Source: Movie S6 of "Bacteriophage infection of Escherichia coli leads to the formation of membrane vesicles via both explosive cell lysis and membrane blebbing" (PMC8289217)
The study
The authors infect Escherichia coli K-12 strain MG1655 with the lytic bacteriophages T4 or T7 and use live microscopy, plus electron microscopy of phage lysates, to ask whether infection is associated with the formation of membrane vesicles, and if so by what route.

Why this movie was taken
It follows the membranes of individual living cells after addition of T7 phage; a companion movie does the same with T4. The bacteria lie on LB medium solidified with gellan gum that contains the lipophilic dye FM1-43FX (green), which stains membranes. There is no separate marker for the phage, the cell contents, or the inner versus outer membrane. Images were taken by live super-resolution 3D structured illumination microscopy (3D-SIM). Single panel, 31 frames. The white bar is the scale bar, 2 µm according to the matching figure. No clock is printed and the frame interval is not stated. The phage and movie number are inferred from file order and the text, as the file's own caption gives no description.

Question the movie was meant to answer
What happens to the membranes of T7-infected E. coli cells over the time filmed?

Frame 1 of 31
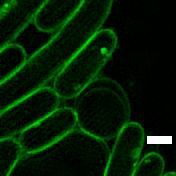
These are *E. coli* cells packed side by side, each enclosed by an inner membrane, a thin peptidoglycan wall and an outer membrane. The wall holds the rod shape against turgor. FM1-43FX lights up the envelope, but in intact cells the two membranes lie too close together to be resolved, so each cell shows one continuous contour.

From other work, T7 adsorbs to lipopolysaccharide, injects its DNA and takes over transcription. Later, holin permeabilises the inner membrane, endolysin cuts the peptidoglycan, and spanins remove the outer membrane barrier, in the current model by fusing it to the inner one (PMC6139136). The experiment asks what becomes of the membranes, including whether they reseal as vesicles.

The population is already at mixed stages. Most cells remain rods with smooth, closed envelopes, so their walls still bear load. One cell beside them is nearly spherical and about twice as wide as the rods, as expected if its wall has been cut. A sphere of that size needs about as much membrane as one rod four to five widths long, so one rounded-up cell could supply it. The stated bar makes it about 4.5 µm across but the rods about 2.1 µm wide, roughly double the usual *E. coli* width, so ratios are safer than micrometres. Its faint envelope shows a second arc inside the first, probably inner membrane pulled away from outer, though a fold or overlapping neighbour is possible. The large, broad cell below it may also be swelling. One rod carries a bright membrane focus near its pole, perhaps a vesicle or infolding; phage cannot be identified here.

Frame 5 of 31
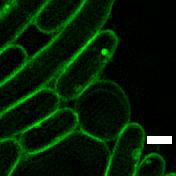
The envelopes change little over this interval: no cell bursts, and none visibly changes from rod to sphere. The rods keep their width and smooth poles, so their walls still carry the turgor load. The spherical cell also keeps its size, so it is not taking up water fast. Its osmotic gradient may have collapsed through a leaky inner membrane, or an intact membrane may still be holding modest tension; size alone cannot decide. In *Pseudomonas*, round cells formed before explosive lysis still exclude a dead-cell dye (PMC4834629), so a quiet sphere need not be a leaky one.

The second arc inside this sphere persists but grows fainter, while the outer contour stays continuous and becomes slightly brighter. Simple dye loss therefore fits poorly; inner membrane slipping out of the focal plane, breaking down or settling back against the outer membrane could each explain it. The sphere also shifts about 0.1 µm (by the stated bar) toward the broad cell below it, too little to interpret yet.

The bright focus keeps its place beside the rod's pole, so it is probably attached or confined rather than drifting freely. In the rod bordering the sphere on its other side, a diffuse patch along the envelope looks rounder, possibly an internal vesicle or infolding, but the change is slight.

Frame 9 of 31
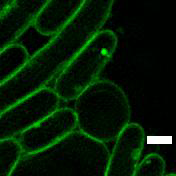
The spherical cell is still a closed shell, but its second, inner membrane layer is disappearing from view. The inner arc weakens step by step, roughly in place, until only a trace remains near the top, while the outer contour stays continuous and the diameter holds. The dye is bleaching in the rods, yet the sphere's outer contour does not dim, so it gains brightness relative to every neighbour as the arc is lost. Bleaching therefore cannot explain the arc. The inner membrane has probably broken up, come to lie against the outer one or moved out of focus; the frames cannot separate these.

The sphere neither swells nor shrinks, but it keeps creeping into the broad cell, now by about 0.2 µm on the stated scale. The broad cell may be yielding, although a slow change of focus could mimic this.

The neighbouring rods keep their shape, so their walls still hold. The bright focus lies inside its rod's outline, apparently joined to the envelope by a short stained bridge, which favours a tethered vesicle or infolding over a particle outside. A faint stained body now appears just beyond that pole, possibly a released vesicle, but nothing was seen leaving the cell. Similar faint bodies flickered beside the sphere in frames 1 and 4, so small stained particles were already present in the gel.

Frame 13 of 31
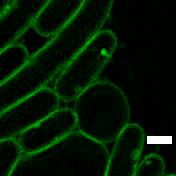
The membranes are in a quiet phase: no cell bursts or rounds up, and the rods' walls still hold. The spherical cell remains a closed shell of constant size with only a trace of its inner layer, so its remaining envelope holds without visible wall support. Either little osmotic drive is left or the membrane can bear what remains. It has crept about 0.2 µm into the broad cell since the start, by the stated scale, while that cell still keeps its faces and corner. This would fit a broad cell slowly losing stiffness or turgor, but remains a guess.

The intact rods keep extra membrane at their envelopes. The bright focus stays joined to the side of its rod near the pole by the short stained bridge, and the patch in the rod beyond the sphere again looks like a rounded body against the envelope. Staying put favours attached vesicles or infoldings over freely diffusing ones, but the dye cannot show whether they are open to the outside, or whether T7 caused them.

The faint body outside the pole shifts back and forth, sometimes touching the envelope. That suggests a small, loosely held or free vesicle jostled by thermal motion, though its source remains unseen.

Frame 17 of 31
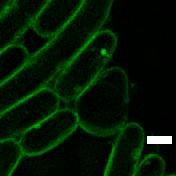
The large, broad cell beneath the sphere has most likely lysed, and quickly. Until frame 15 it pressed against its neighbours with a distinct corner, while the sphere crept slowly into it. In frame 16 the envelope at that corner, beside the adjoining rod, weakens and breaks up, and by frame 17 it is gone. The rod to its left now bulges into the vacated space: its flank moves out by about 0.15 µm (by the stated bar) between frames 16 and 17, after holding still until then. That is expected of a turgid cell whose opposing pressure has vanished. This supports the earlier suspicion that the broad cell was failing; T7 endolysin cutting its wall would explain it, but infection is not marked.

The spherical cell is shoved away between frames 16 and 17, its far side moving about a third of a rod width along the neighbouring rod, probably driven by outflowing contents. It deforms into a dome, so its shell is compliant. Its free side is still drawn, but the stain drops abruptly partway down that side, which could be the start of a tear or blur from movement during SIM acquisition; a faint arc at its old position suggests that it moved during the exposure. The thick membrane band beneath it may be collapsed envelope from the lysed cell stacked against it, or the same motion blur. No new vesicles are resolved yet, and the small body outside the sphere was there before the rupture.

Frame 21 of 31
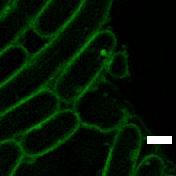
The spherical cell has now ruptured, and its envelope is being turned into fragments and vesicle-like remnants. The break is abrupt: most of its free-side contour is still drawn in frame 17 and gone by frame 18. The shell either kept some membrane tension or was torn by the disturbance from its neighbour's lysis.

The torn membrane reorganises within a single frame interval. By frame 18 a compartment about 1.5–2 µm across by the stated bar lies beside the neighbouring rod's pole, and its angular outline is already unbroken all round, with only its upper edge thinner. Closure was therefore too fast to follow, and the outline stays angular to frame 21. In *Pseudomonas*, membrane fragments from exploding cells curl and self-anneal into vesicles (PMC4834629); that probably happened here, though a preformed pocket of the sphere flung up the rod is possible. The compartment's upper outer corner is drawn into a short strand ending in a small stained body, which keeps the corner pointed.

Other membrane gathers along the rod's flank, with two small foci in the vacated space and a fine strand past the adjacent rod's tip. The wavy membrane below looks slack, supporting the broad cell's loss of turgor, and a blurred bulge appears where that cell meets a rod on its other side. Surrounding rods remain intact, so their walls still hold.

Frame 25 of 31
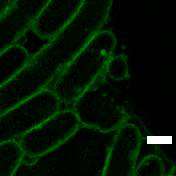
The ruptured cell's membrane is settling into closed remnants rather than dispersing. The compartment beside the rod's pole rounds up at constant average width as a pinning point gives way. The strand from its upper outer corner thins over frames 22–23, and from frame 24 a gap separates the corner from the small stained body at its tip. The body stays where it was while the corner draws back, so the strand has probably broken, leaving a separate small vesicle or fragment; a strand leaving the focal plane would look alike. The compartment then slides slightly back along the rod and shortens, with a rounder lower edge. That fits a resealed vesicle relaxing, although stained knots at both outer corners still hold part of its shape. A tilted or shifting sheet could look similar in one optical section. Membrane stays heaped along the rod's flank, and the small foci in the vacated space barely move, so they are probably tethered to debris or the gel rather than diffusing freely.

Elsewhere, the blurred bulge where the lysed broad cell meets a neighbouring rod resolves into a loop about half a rod wide. This may be collapsed envelope curling into a vesicle, a bleb, or an existing fold coming into focus. The surrounding rods keep their shape and none bursts, so the remodelling here follows the earlier lysis; the tethered bright focus also persists.

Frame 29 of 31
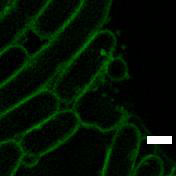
The remnant of the ruptured cell is now a nearly round vesicle, about 1.7 µm across by the stated bar, or four-fifths of a rod width. Its last flat sides bow outward by frame 27, after which the shape holds. Its average width has not changed since it appeared, so it has rounded without visibly gaining membrane or swelling. The stained knot at its upper outer corner shrinks against the contour, while the lower one persists. A closed membrane freed from a pinning point would round up like this, as bending energy and any slight tension even out its curvature. This strengthens the resealing interpretation over a tilted open sheet, although one optical section cannot prove closure.

The loop between the lysed broad cell and its neighbour also becomes a clearer, rounder ring, but it stays against the cell contours, so it may be either a closing vesicle or a bleb of slack envelope. A second faint body appears beyond the nearby rod's pole from about frame 27, besides the one left by the broken strand, and another in the vacated space. These may be small vesicles drifting into focus, since no budding is seen. The rods stay intact, and the tethered focus remains attached, so the large vesicle here comes from a lysed envelope rather than visible blebbing of an intact cell.

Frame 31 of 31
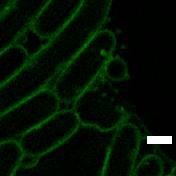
The resealed membrane has reached a near-resting shape. The large vesicle beside the rod's pole stays about 1.7 µm across by the stated bar, with a continuous outline and its lower outer knot still attached. It neither swells nor collapses, so it is probably closed or nearly so and close to osmotic balance, with the knot perhaps a leftover fold or attachment to debris.

The loop between the lysed broad cell and its neighbour instead widens and flattens against the rods from frame 30. This favours slack envelope still continuous with the cell contour over a closed vesicle, though a shift in focus could contribute.

The bright focus remains joined to its rod by a stained stalk, and the small foci in the vacated space stay nearby, as does the body left by the broken strand. No further cell lyses. Overall, the large vesicle seen here arose after explosive rupture of a wall-weakened cell; T7 is its probable cause, but the dye cannot prove it.

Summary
Turgor presses the *E. coli* envelope against a peptidoglycan wall that keeps the cell a rod. From other work, T7 holin, endolysin and spanins breach the inner membrane, wall and outer membrane in turn. The frame interval is unknown, so times are frame numbers. Sizes use the stated 2 µm bar, which makes the rods about 2.1 µm wide, roughly double the usual, so ratios are safer.

From frame 1, one cell is already near-spherical, about 4.5 µm across or twice a rod's width, so its wall has probably failed. A second arc inside it, probably detached inner membrane, fades to a trace by about frame 9, while the outer contour does not dim. The sphere keeps its size but creeps about 0.25 µm into the broad neighbouring cell by frame 15. Between frames 15 and 17 the broad cell loses its taut outline and an adjoining rod bulges toward it, so it has most likely lysed. The sphere deforms by frame 17 and ruptures by frame 18. Its membrane gathers along a rod, leaves small foci, and forms an angular compartment whose outline is already unbroken at frame 18. A strand from one corner parts by about frame 24, leaving a small separate body, and the compartment rounds into a vesicle about 1.7 µm across by frames 27–29, stable to frame 31. The other rods remain intact.

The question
The movie answers this partly. It shows that the envelope of a rounded cell can rupture abruptly (frames 17–18) and that its remnants become a large, apparently closed vesicle (frames 18–31), with smaller foci that may also be vesicles. If both are spheres, that vesicle holds only about one seventh of the ruptured cell's surface. This favours vesicle formation through explosive lysis, as described in *Pseudomonas* (PMC4834629). Intact rods are not seen releasing vesicles here, although faint bodies outside the cells have no visible source, and some appear before either lysis. Two other movies of the set show vesicles attached to rods that keep their outline, so blebbing is not excluded.

Infection is unmarked and there is no uninfected control in this movie, so T7 is only the probable cause. The dye cannot tell inner from outer membrane, a single optical section cannot prove closure, and only one rupture is clearly followed.

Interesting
1. Rupture of the sphere follows its neighbour's lysis within one to two frames, and the sphere is visibly shoved in between. Mechanical disturbance or released endolysin might trigger it, or the timing may be chance. Confidence is low to moderate. Lysis times of touching and separated cells could be compared, including beside laser-lysed cells.

2. The inner arc fades while the outer shell stays closed and gains brightness relative to bleaching neighbours. The inner membrane may have broken up, leaving outer membrane alone to hold the cell, or have come to lie against the outer one. Without spanins, lambda lysis stalls as fragile spheres bounded by intact outer membrane (PMC6139136), so such a shell is plausible. Confidence is low, because a focus shift could contribute. Separately labelled inner- and outer-membrane proteins would test this.

3. An intact rod keeps a bright, stalked membrane focus near its pole throughout. It could be an infolding or tethered internal vesicle, either an infection effect or a dye-induced structure. Its persistence is certain, its identity is not. Uninfected controls, correlative electron tomography and a membrane-impermeant quencher, to test whether it opens outside, would help.

